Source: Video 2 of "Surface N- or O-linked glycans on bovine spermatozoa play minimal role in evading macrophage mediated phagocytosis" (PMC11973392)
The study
The authors use enzymes to strip N- or O-linked glycans from frozen-thawed Sahiwal bull (Bos indicus) spermatozoa, put the sperm with macrophages grown from cow blood monocytes (about 5-7 days with M-CSF), and use flow cytometry to test whether the sugars affect phagocytosis.

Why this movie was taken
It is one of three live bright-field movies, one per sperm type: intact surface (Video 1), N-glycans removed (Video 2, this one) and O-glycans removed (Video 3). For the assay, N-glycans were removed with PNGase F for 2 h at 37°C, and sperm and macrophages were co-incubated in RPMI for 1 h at 37°C, about two sperm per cell. Single grey panel; no fluorescence is shown. The frames carry no labels, clock or scale bar. Frame interval, magnification and time since sperm were added are not stated. The file has 303 frames but only about 42 distinct ones, so many are repeats.

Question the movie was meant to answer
How do a live macrophage and spermatozoa treated to remove surface N-glycans interact, and are any sperm taken up?

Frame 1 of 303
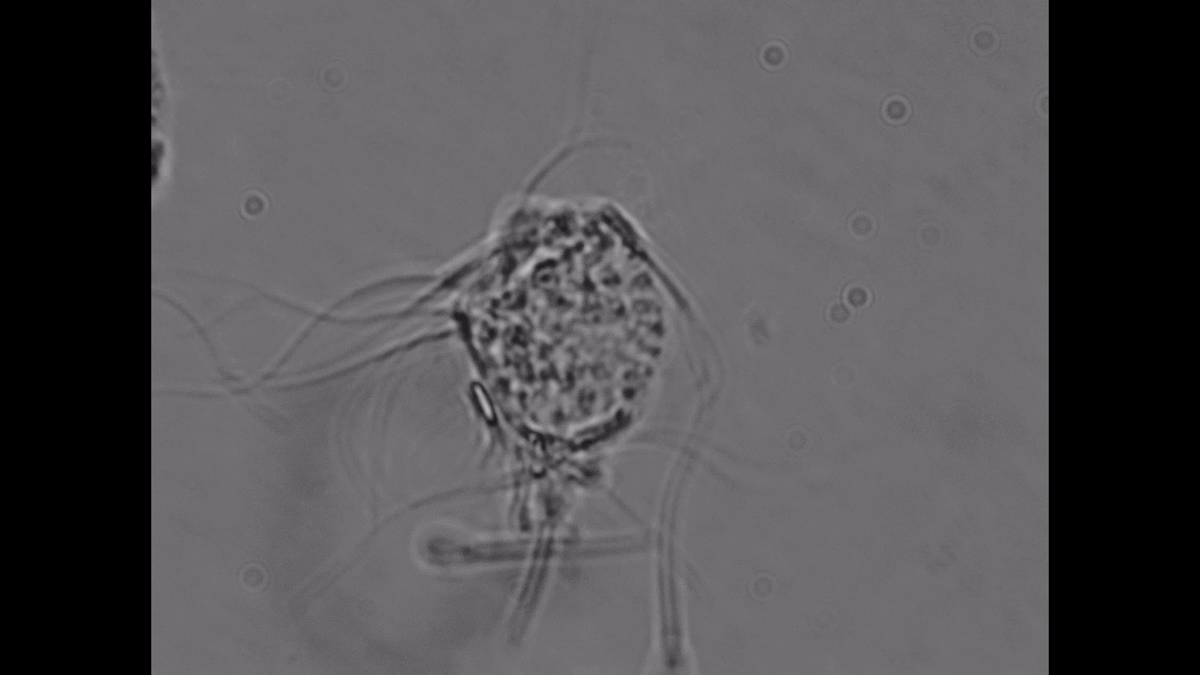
The system is a bovine monocyte-derived macrophage meeting bull spermatozoa treated with PNGase F, which cuts N-linked glycans from surface glycoproteins. A macrophage normally takes up a target in steps: receptors such as lectins, scavenger, Fc and complement receptors bind its surface, actin pushes membrane around it, and the closed phagosome matures by fusing with lysosomes. A sperm is an awkward target, with a flat head and a flagellum several times longer than the head, so binding can occur without complete engulfment. Sperm glycans, many capped by sialic acid, could mask the cell or serve as ligands themselves; removing the N-linked class tests which role matters, though this movie alone has no intact-surface comparison.

The encounter is already well advanced. One large macrophage, its cytoplasm packed with granules and vesicles, carries several sperm, whose flagella converge on its margin from several sides. A narrow, refractile body against its flank is probably a flat sperm head seen edge-on, and longer dark profiles along the border may be other heads pressed to the membrane. Not every sperm is held by its head: near the base, out-of-focus sperm bodies, including one with its blunt end pointing into the medium, probably lie with their heads away from the cell and touch it by midpiece or tail, if at all. Long tails remain outside, so the frame supports multiple attachment. It cannot establish uptake: a head lying over the cell looks much like one inside it, and a single frame cannot show whether the tails still beat.

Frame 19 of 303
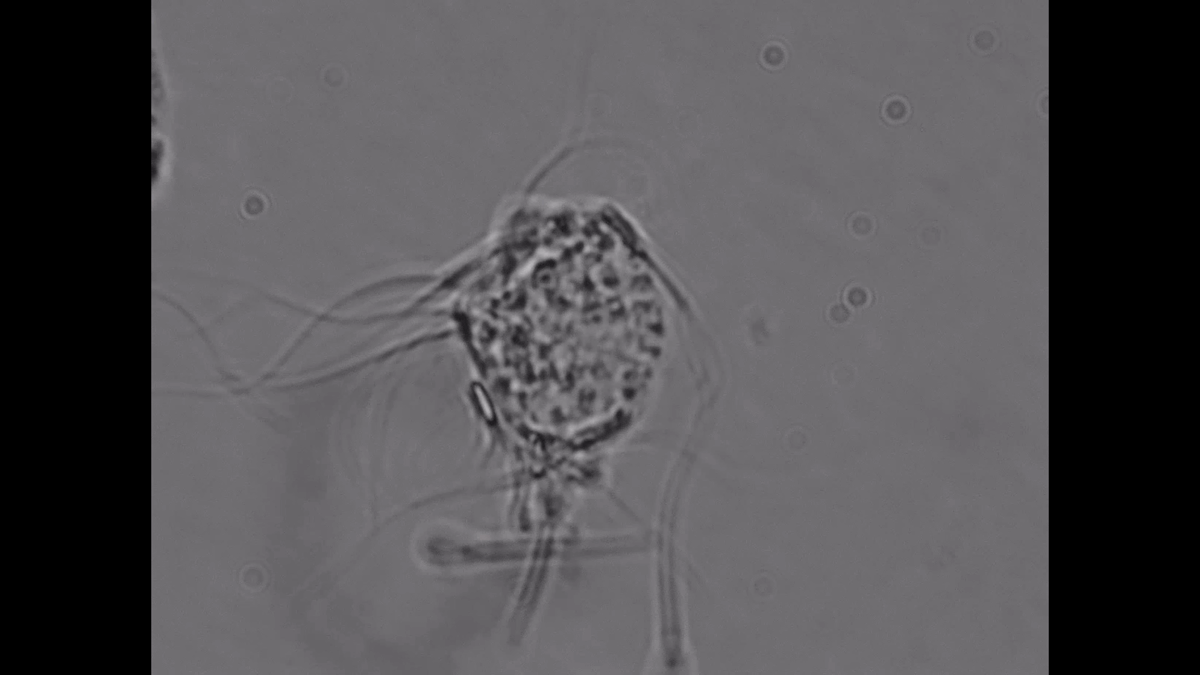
The macrophage holds its sperm firmly over this interval, while at least one of their flagella shifts. The refractile head on its flank and the dark profiles along its border keep their positions, as expected if adhesion anchors the heads. A faint tail leaving the opposite side of the cell's base, by contrast, bends slightly farther away from the cell late in the interval and loses contrast. It appears as two parallel dark lines around a paler core, probably one flagellum lying out of focus, although two tails side by side would look similar. Its shift is less than a tenth of the length of a border profile; if those profiles are heads about 9 µm long (PMC9832681), the tail moves less than 1 µm. The faint nested arcs beside the flank do not move, so they do not mark a sweeping tail.

Neighbouring tails stay in place, which argues against bulk flow across the field, though passive wobble or a tail leaving focus remains possible. If the movement is active, axonemal dynein is still consuming ATP in a thawed, PNGase F-treated sperm, so capture would not require a dead target. So small a shift does not require a working axoneme. No membrane visibly advances and no tail shortens; with few distinct frames, that cannot rule out slow engulfment.

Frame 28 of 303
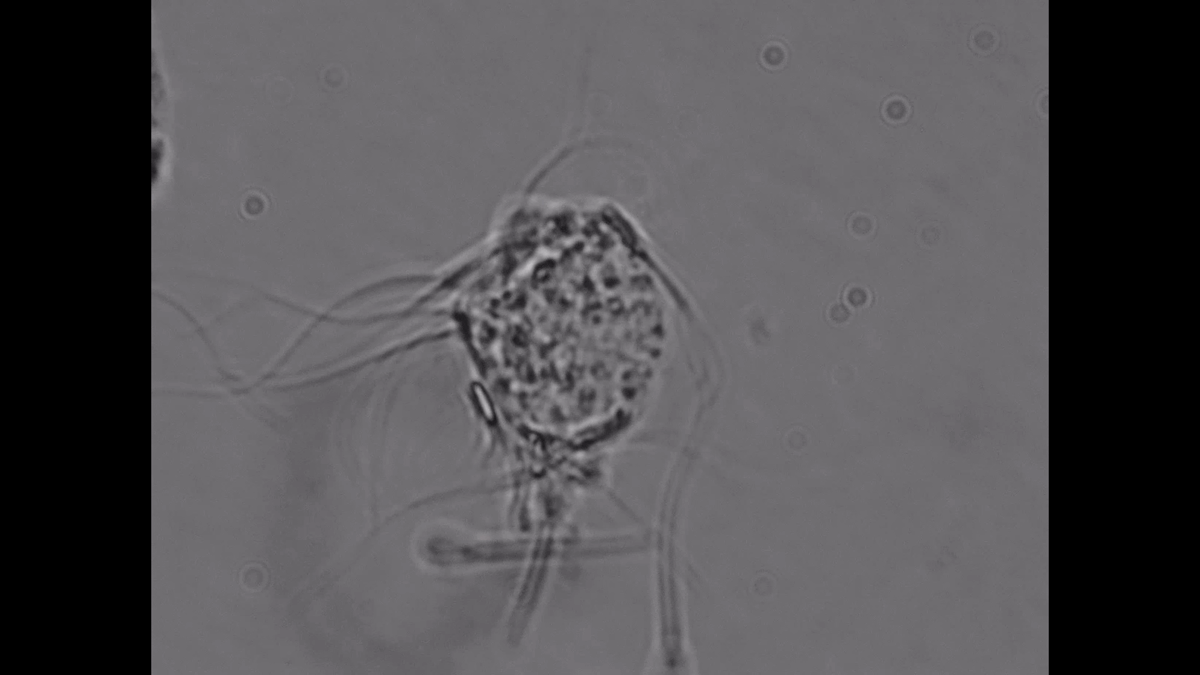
The macrophage's interior is in motion while its grip on the sperm stays unchanged. Small granules in the central cytoplasm and along the flank away from the refractile head shift slightly, sharpen or fade, and a ringed vesicle near the cell's upper side loses its crisp centre. Neighbouring granules change differently while the cell outline holds, so this is not stage drift. These are probably endosomes, lysosomes and other vesicles jostling in a fluid cytoplasm. Some may be carried along microtubules by dynein and kinesin, but displacements this short and undirected could equally be Brownian motion, or granules crossing the focal plane, so they do not prove the cell is metabolically active.

The refractile head and the dark border profiles do not share this movement, as expected of bodies anchored at the surface, though a head in a tight phagosome could also sit still. The faint tail beside the base swings most of the way back toward its starting arc, while the other tails stay put. A small outward shift followed by a return suits a flagellum flexing about an anchored part, actively or passively. No tail moves inward, so uptake remains undemonstrated.

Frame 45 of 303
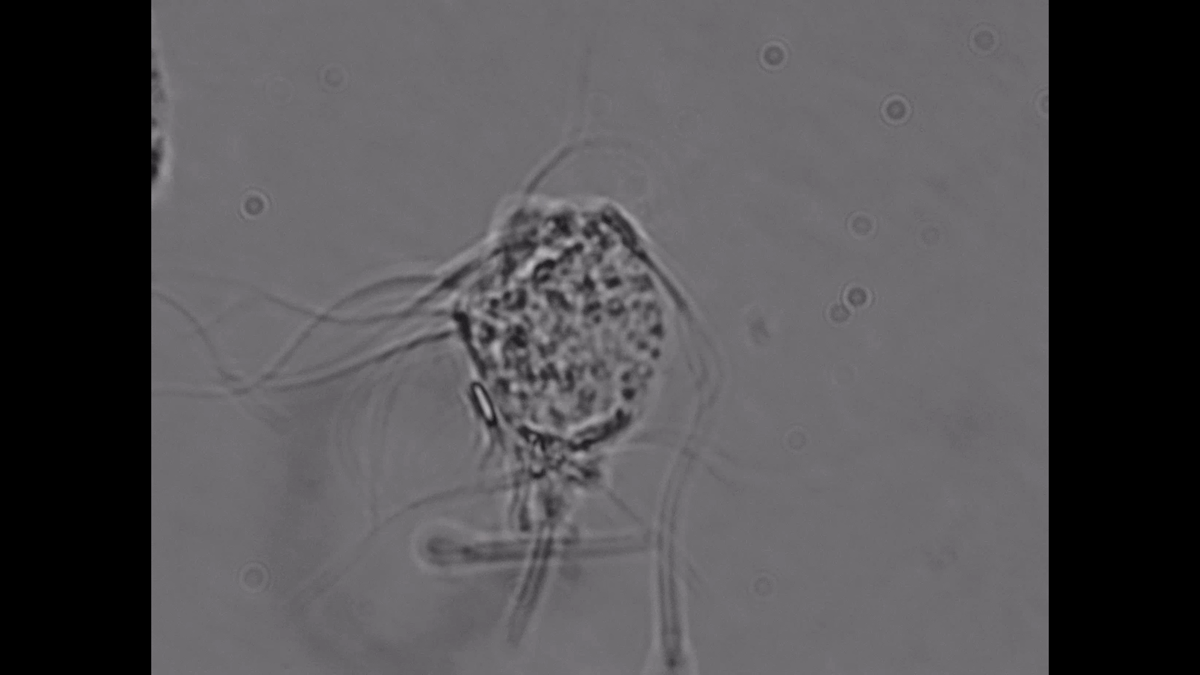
One captured sperm's flagellum keeps shifting slightly while the macrophage's hold stays unchanged. The faint tail leaving the base of the cell, opposite the refractile head, first sits close to its starting arc, then moves a little farther from the cell late in this interval. This second outward shift is smaller than the first, and its neighbours stay still. A live axoneme could be responsible, but thermal wobble of a flexible tail or a change of focal depth could still do this, and two small changes of shape are not a measured beat.

The heads along the macrophage's border hold their places, so any force this tail makes is not enough to pull a sperm free. Granules in the cytoplasm keep jostling without net direction. No membrane extends along a tail and no tail draws inward, so the interaction still reads as stable binding, with engulfment neither shown nor excluded.

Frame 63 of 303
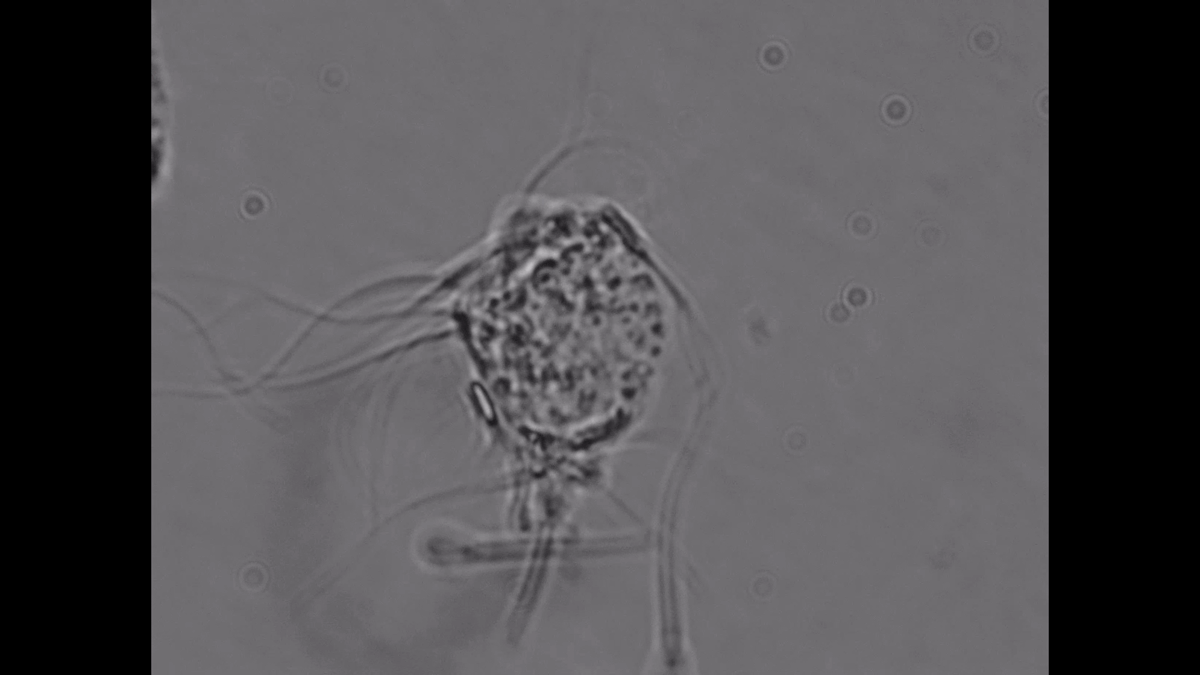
The moving sperm's flagellum shifts outward again and then fades, without being taken up. The faint tail at the base of the macrophage, opposite the refractile head, is first displaced a little farther from the cell, with its near part well defined. By the end its far part is reduced to a weak smear, as it was when the tail first moved. Neighbouring tails stay visible, so a focus change across the whole field is unlikely. The tail has probably moved during the exposure or tilted out of the focal plane. That could be active bending or passive swinging. The tail's fading is not evidence of uptake, because no membrane follows it and no head moves inward.

Inside the macrophage, granules keep shifting locally, and the ringed vesicle near the upper side regains its dark centre. That reversal suggests its contents or its depth fluctuate, rather than a lasting step such as fusion. The other heads and tails remain held at the margin.

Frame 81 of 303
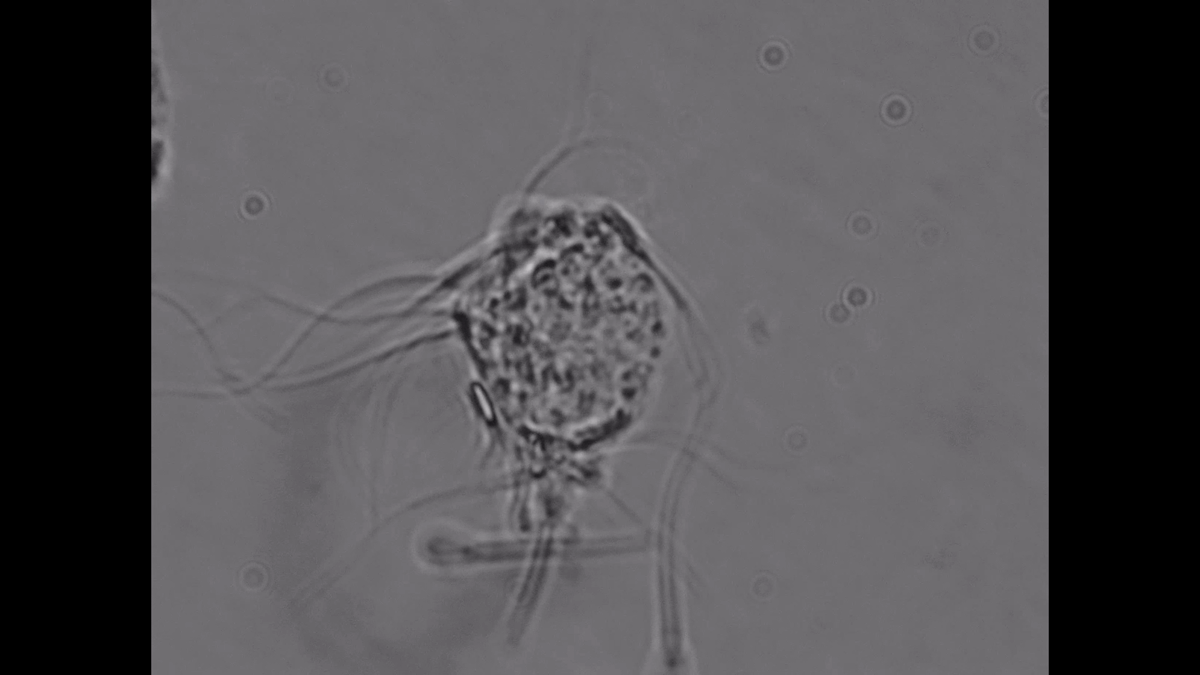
The moving sperm's flagellum comes back into view, confirming that its fading was not uptake. The tail beside the base of the macrophage, opposite the refractile head, is still weak midway, then reappears as a shallow S close to the arc it had at the start of the movie. Its two parallel dark lines, seen since the first frame, are distinct again. Neighbouring out-of-focus flagella have the same double edge, so this is probably one defocused tail rather than a fork or two moments blended together, although two tails side by side cannot be excluded. A return to the starting shape suits a tail springing back elastically as well as it suits repeated bending by a live axoneme.

The macrophage still holds the other heads and tails where they were, and no membrane advances along them. Its granules keep shifting locally, and the ringed vesicle near the upper side changes its inner pattern again, with no sustained transport or fusion evident. The movie still shows durable attachment without demonstrated engulfment.

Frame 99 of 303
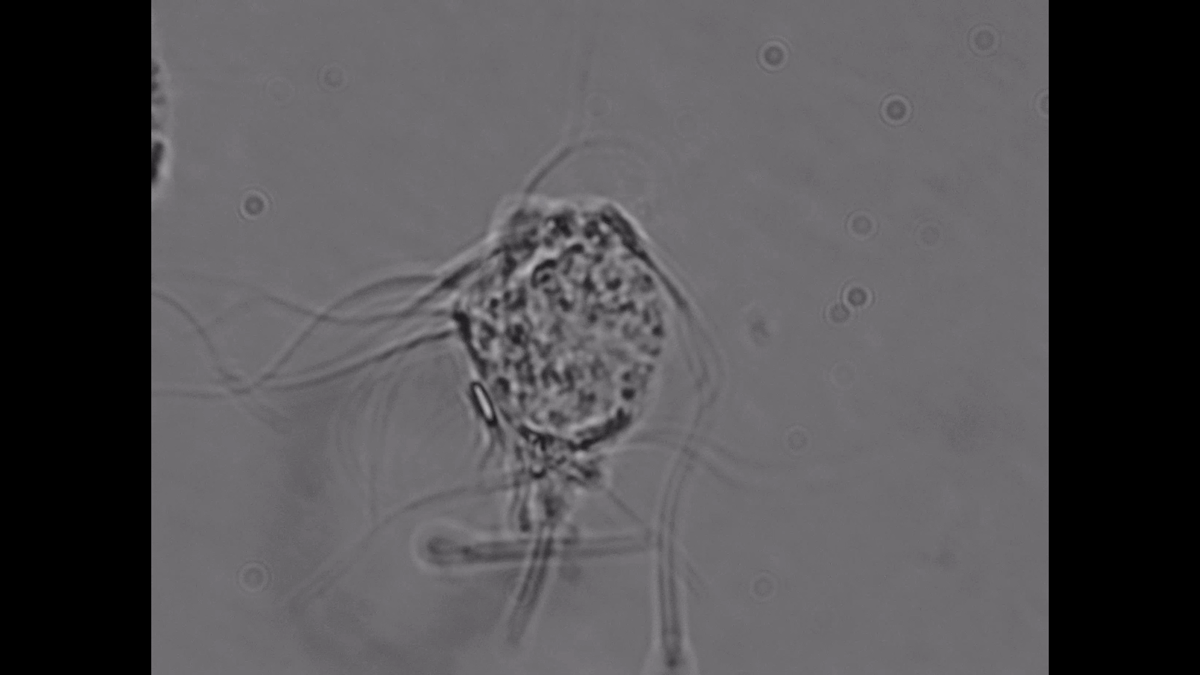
The moving sperm's flagellum settles back into the posture in which the movie began. Its tail, beside the macrophage's base opposite the refractile head, leaves the cell in a downward arc and runs outward with its far part levelling off: the same shallow S, drawn as the same two parallel lines, that it had in the first frame. Opposite curves along a tail can come from dynein sliding opposite sides of the axoneme, but here the S is the resting shape, and no bend is seen travelling toward the tip. The earlier small excursions therefore look like displacements from this shape, active or passive, and are not evidence of a propagated flagellar wave.

The macrophage does not visibly respond. The refractile head, border profiles and other tails hold position, and no membrane climbs the moving tail. Its granules rearrange locally without net direction. A sperm can thus stay tethered while its tail shifts, with engulfment undemonstrated.

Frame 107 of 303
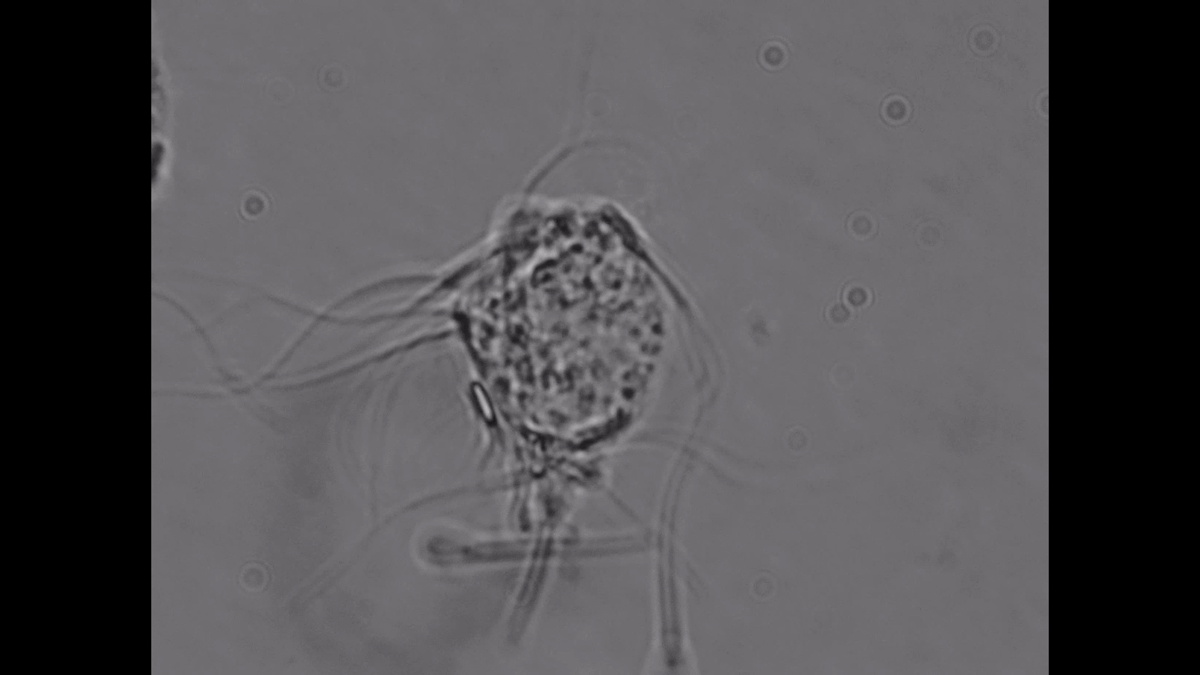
The moving sperm's flagellum keeps its starting posture while the macrophage's cytoplasm keeps churning. The tail beside the cell's base holds the shallow S it had reached, even though granules elsewhere have changed strongly, so this is a new exposure and not a repeated frame. A vigorously beating tail would be unlikely to show the same shape in successive exposures, although sampling at matching phases of the beat could do it. The sperm may bend only slowly or intermittently, perhaps because it is short of ATP or hindered by its tether, or its tail may have been displaced passively and sprung back.

Inside the macrophage, several granules along the flank away from the refractile head become sharper and more distinct, and others in the lower cytoplasm regroup. They are probably vesicles moving short distances or crossing the focal plane, with no shared direction toward a captured sperm. The heads stay at the margin and no membrane advances, so the sperm remain attached without demonstrated uptake.

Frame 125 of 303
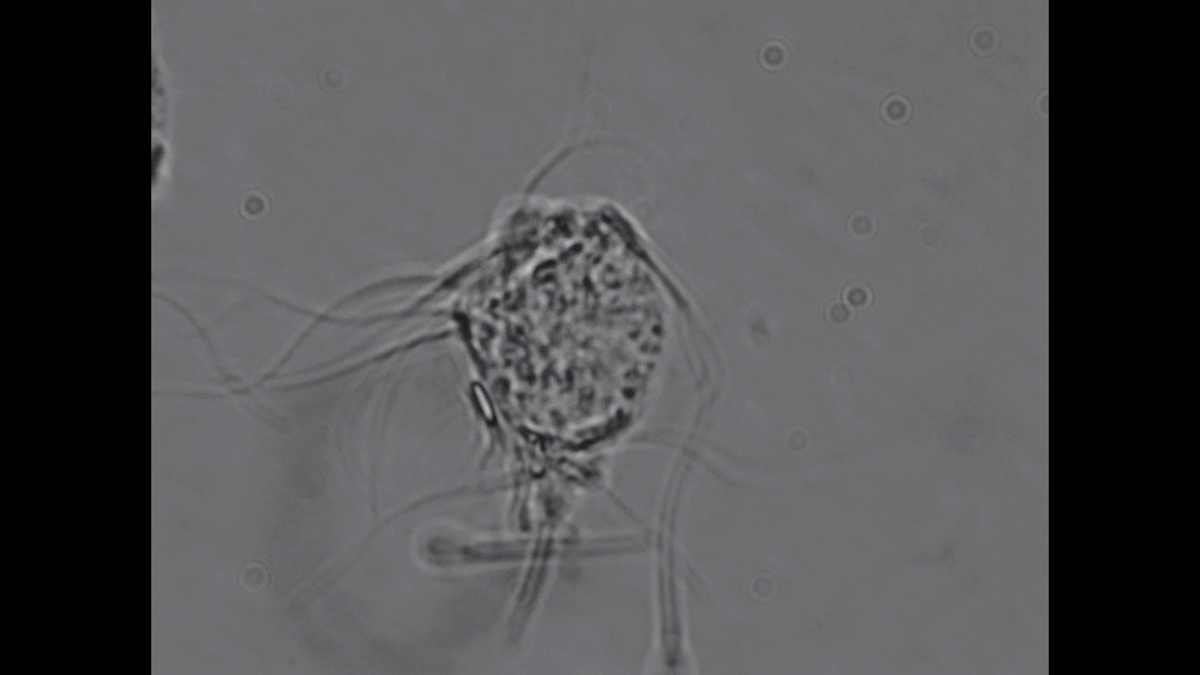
The moving sperm's flagellum shows no further displacement while the macrophage's granules continue to rearrange. The tail beside the cell's base holds the same shallow S throughout this interval. Intermittent or failing motility, perhaps from low ATP or mechanical hindrance at the tether, would explain this, and so would a passive tail that has settled. The stillness is weak evidence, because the compressed video carries the faint tail and the empty background from one exposure to the next almost unchanged; small movements could be lost.

Inside the macrophage, granules in the central cytoplasm lose their crisp, separate outlines and form a more smeared, streaky pattern, while larger dark vesicles along the flank away from the refractile head largely keep their places. The smaller vesicles are probably jostling or leaving the focal plane, with no shared path toward a captured sperm. The heads and other tails remain at the margin without visible membrane advance, so attachment persists and uptake remains undemonstrated.

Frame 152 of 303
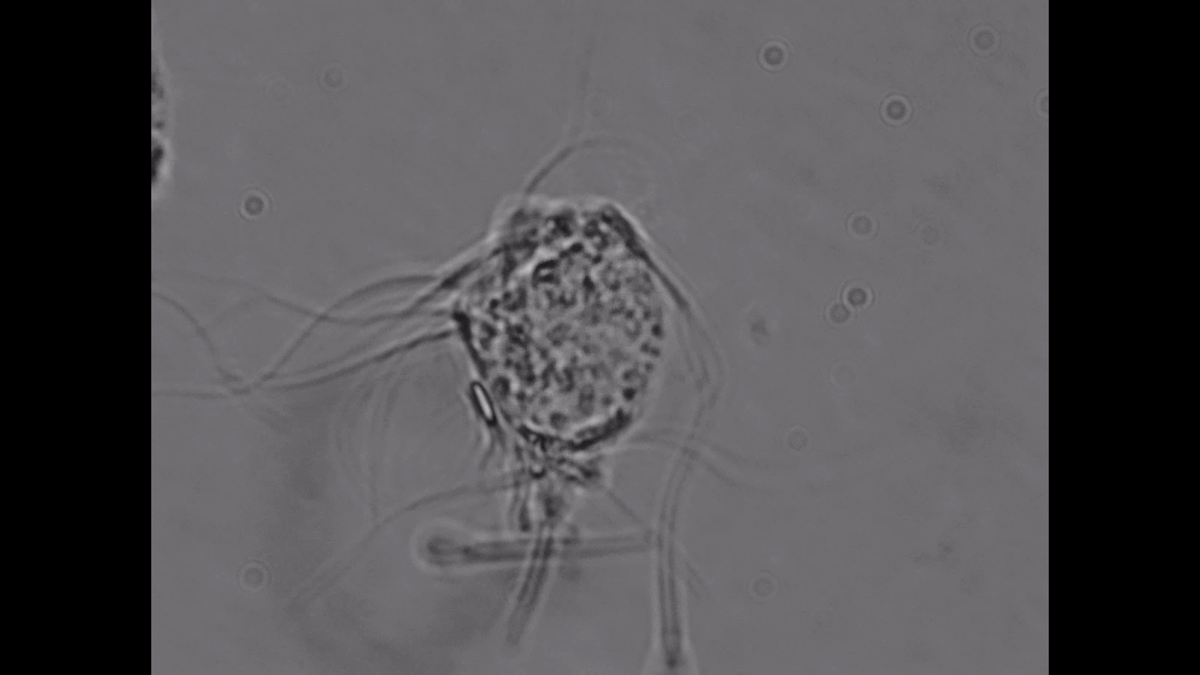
The macrophage's small vesicles rearrange steadily, while its captured sperm and their tails stay still. Fine granules in the central cytoplasm and toward the flank away from the refractile head take up a new pattern in each new exposure of this interval, by a similar amount each time. The ringed vesicle near the upper side now shows a dark bar within its arc, another fluctuation in contents or depth. Larger dark vesicles along the far flank barely move. Small bodies moving more than large ones suits thermal jostling in a crowded cytoplasm, though larger vesicles could also be tethered to cortical actin. Random movement need not be purely thermal: in fibroblasts, myosin II raises the mobility of vesicles without giving them a destination (PMC6125338).

The tail beside the cell's base keeps its shallow S as far as so faint and compressed a structure can show. No head moves inward and no membrane advances along a tail: the sperm remain attached, with uptake undemonstrated.

